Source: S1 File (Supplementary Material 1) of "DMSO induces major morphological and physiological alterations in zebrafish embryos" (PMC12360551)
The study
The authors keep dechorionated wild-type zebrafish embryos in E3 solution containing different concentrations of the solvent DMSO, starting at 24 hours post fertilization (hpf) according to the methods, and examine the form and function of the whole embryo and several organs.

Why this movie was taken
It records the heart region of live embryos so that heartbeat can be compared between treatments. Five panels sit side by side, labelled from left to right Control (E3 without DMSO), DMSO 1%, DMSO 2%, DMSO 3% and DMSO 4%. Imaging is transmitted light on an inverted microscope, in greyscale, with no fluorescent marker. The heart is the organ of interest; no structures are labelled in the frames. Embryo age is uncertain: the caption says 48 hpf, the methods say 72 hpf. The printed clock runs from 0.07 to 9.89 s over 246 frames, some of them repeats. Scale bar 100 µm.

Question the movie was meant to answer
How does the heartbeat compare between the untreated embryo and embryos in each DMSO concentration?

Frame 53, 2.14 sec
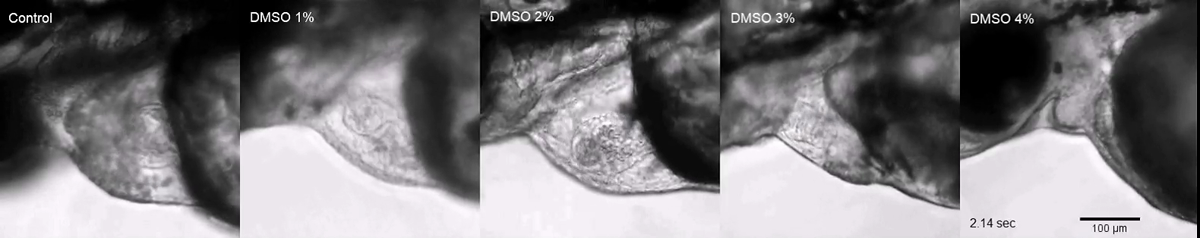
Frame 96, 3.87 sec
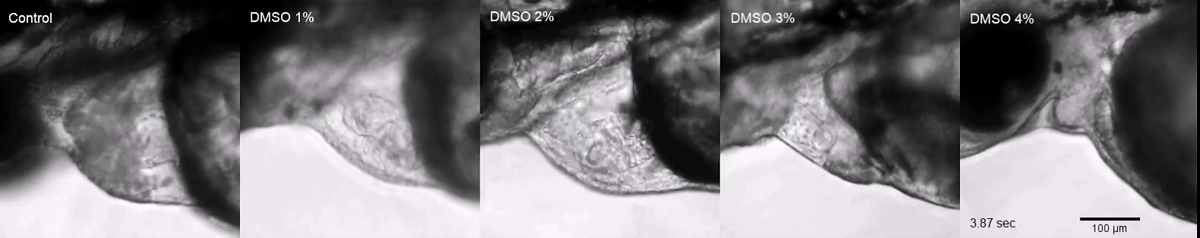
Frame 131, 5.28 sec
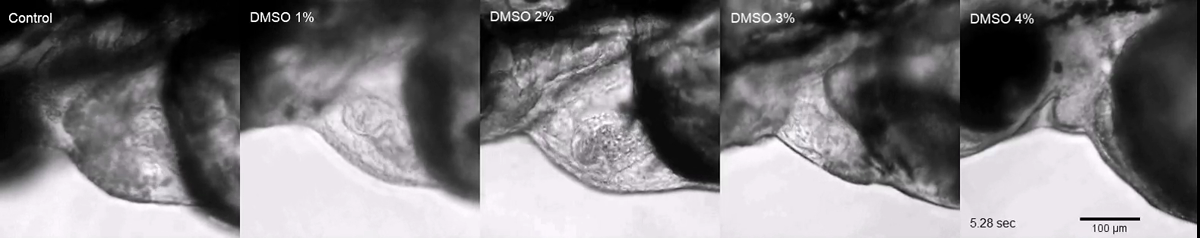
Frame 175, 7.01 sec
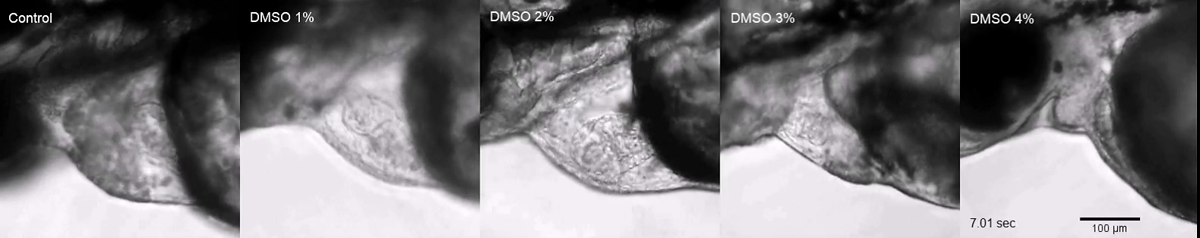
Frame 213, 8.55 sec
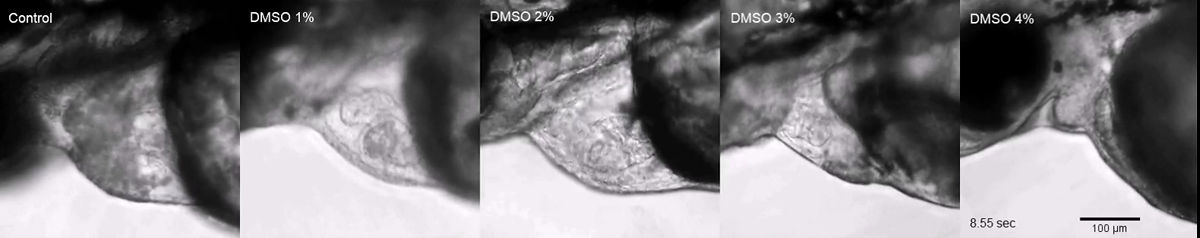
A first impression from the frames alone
The 4% heart keeps near-metronomic timing at a very low rate, with short twitches and long rests. Seen (full-rate notes): seven twitches near 0.6, 2.1, 3.6, 5.1, 6.6, 8.1 and 9.5 s, about 1.5 s apart. Each lasts a few tenths of a second, and the sac lies still for most of the cycle. The contact sheets are too sparse to show this. Inference: the low rate comes mainly from a longer rest, not from a drawn-out contraction, so impulse generation or delivery is more suspect than contraction speed. A slow pacemaker would give this pattern, but so would fixed-ratio conduction block, in which a faster inflow or atrium outside the visible region drives the visible sac only on every second or third impulse. The 1.5 s interval is about three times the 3% heart's 0.50 s. That is suggestive only, because these are different embryos.

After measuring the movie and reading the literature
Slow, regular brief heartbeats in 4% DMSO embryo
In the one zebrafish embryo filmed in 4% DMSO, the heart made seven evenly spaced twitches in ten seconds (about 40 a minute), and nearly all the slowing came from longer pauses between twitches, although each twitch also relaxed somewhat more slowly.

What could not be tested comes first. Whether the slow rhythm reflects a slow pacemaker or blocked conduction needs the atrium and ventricle seen separately. In this clip the chamber in view is unidentified and half the heart may lie behind opaque yolk. Everything below concerns one embryo and seven twitches.

The observation stands. In the 4% DMSO panel a slim sac against the yolk twitches seven times in ten seconds, 1.47 to 1.51 s apart, about 40 a minute, with scatter below the frame spacing. Repeated frames were removed, and motion is confined to the sac, so this is neither body movement nor a video fault. None of the four hearts at 0-3% has such pauses.

The inference that rest, more than contraction, is lengthened holds with a correction. At half height the twitch lasts 0.16-0.18 s, against 0.13-0.18 s in the other panels. At quarter height it lasts 0.31 s, against 0.19-0.28 s elsewhere, and a small tail creeps on to about one second. Relaxation is therefore somewhat slowed. It accounts for roughly a tenth or less of the extra cycle time compared with control; the pause accounts for the rest. The hearts are single animals in different views, so this is descriptive.

For conduction block there is no positive evidence. Folding the rest phases revealed no extra beats, in a test that finds an injected twitch of 5% size. A search for a separate faster rhythm found none, while an injected 3% rhythm was recovered. The threefold match to the 3% heart compares different animals, and against the control the ratio is 3.6. Individual rates in the paper's plot show no clear steps, though with four or five embryos per dose. Against a simple one-to-one reading, the two parts of the sac start together in seven of seven beats, within about 20 ms, so no atrial beat before the ventricular one is seen. The atrium is either hidden or silent.

The source paper reports and plots the rate fall, 159 to 49 a minute. Figures 2, 3 and 11 and Table 1 contain nothing on regularity, twitch length or conduction. The filmed rate matches no plotted 4% point. The nearest precedent is the schneckentempo mutant, regular and slow with contraction kept, traced by pacing to the pacemaker.

Verdict: real but modest. What remains new is a description of one cycle's twitch and pause. Slow pacing is the likelier cause (about 60%), and block is unsupported but open.

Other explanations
1. Fixed 2:1 or 3:1 block with a hidden atrium: about 20%. For: regular timing; 1.485/0.503 = 2.95; only one contraction group visible. Against: no hidden beats above about 5% of a twitch in visible tissue; Fig 3F graded; the 3x match is to another embryo, and against the control it is 3.6.
2. Escape rhythm, or an atrium that does not contract: about 12%. For: upper and lower sac start together (mean difference 4 ms over 7 beats, six within 6 ms, one 21 ms) and differ in relaxation (upper later by 57 ms, 7 of 7), so no atrium-then-ventricle sequence is seen; the 1% heart shows two chambers at different phases. Against: a hidden atrium explains this equally well.
3. Cold or failing embryo: about 5%. Temperature is not stated for the clip; slower relaxation fits general depression too. Cold slows both rate and wall speed (PMC2291041).
4. Body muscle twitch: under 2%; motion is confined to the sac, field shift about 0.05 px.
5. Video artefact: under 1%; repeats are shared by all panels and removed, and beats coincide with nothing global.

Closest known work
Nearest opened: PMC12360551 (source), 4% bradycardia as mean rate; and PMC4335124, zebrafish schneckentempo mutant: severe, regular, one-to-one bradycardia with normal contractility, shown by pacing to be slow pacemaker firing. Same: slow and regular with contraction largely kept. Differs: genetic, cause tested, both chambers seen.
PMC9281569 (opened, passages): HCN blockers or knockdown slow the zebrafish embryo heart.
PMC10531093 (opened, passages): drug-induced 2:1 block, scored from atrial and ventricular rates; the rival's known form.
PMC2291041 (opened, passages): embryo wall motion; cold slows rate and wall speed, MS-222 depresses wall motion.
PMC3474771 (opened, passages): DMSO up to 2.5%, slow heart rate pooled as "abnormal".
PMC8915880 (opened, passages): DMSO 0-2%, no beat timing found.
Left as new: only the descriptive split of the 4% cycle into twitch and pause, in one embryo. Searches 11-13, 18-19, 26-28 and 32 showed no paper giving it.

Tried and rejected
Hidden 2:1 or 3:1 beats in the rest phase: none above about 5% of a twitch. Independent atrial-like rhythm at 1-5 Hz: none, with injected 3-20% controls recovered. An earlier search with a slightly wrong beat frequency gave only values flanking it (0.5-0.62, 0.74-0.78 Hz) and is superseded. Peaks at 1.34, 2.02 and 2.70 Hz are harmonics of a brief pulse. Atrium-to-ventricle delay within the sac: none at onset.
Withdrawn on recheck: the claim that the contraction is simply preserved. It holds at half height and fails at quarter height. The first control duty value, 0.57, came from the opposite polarity of a nearly symmetric trace.

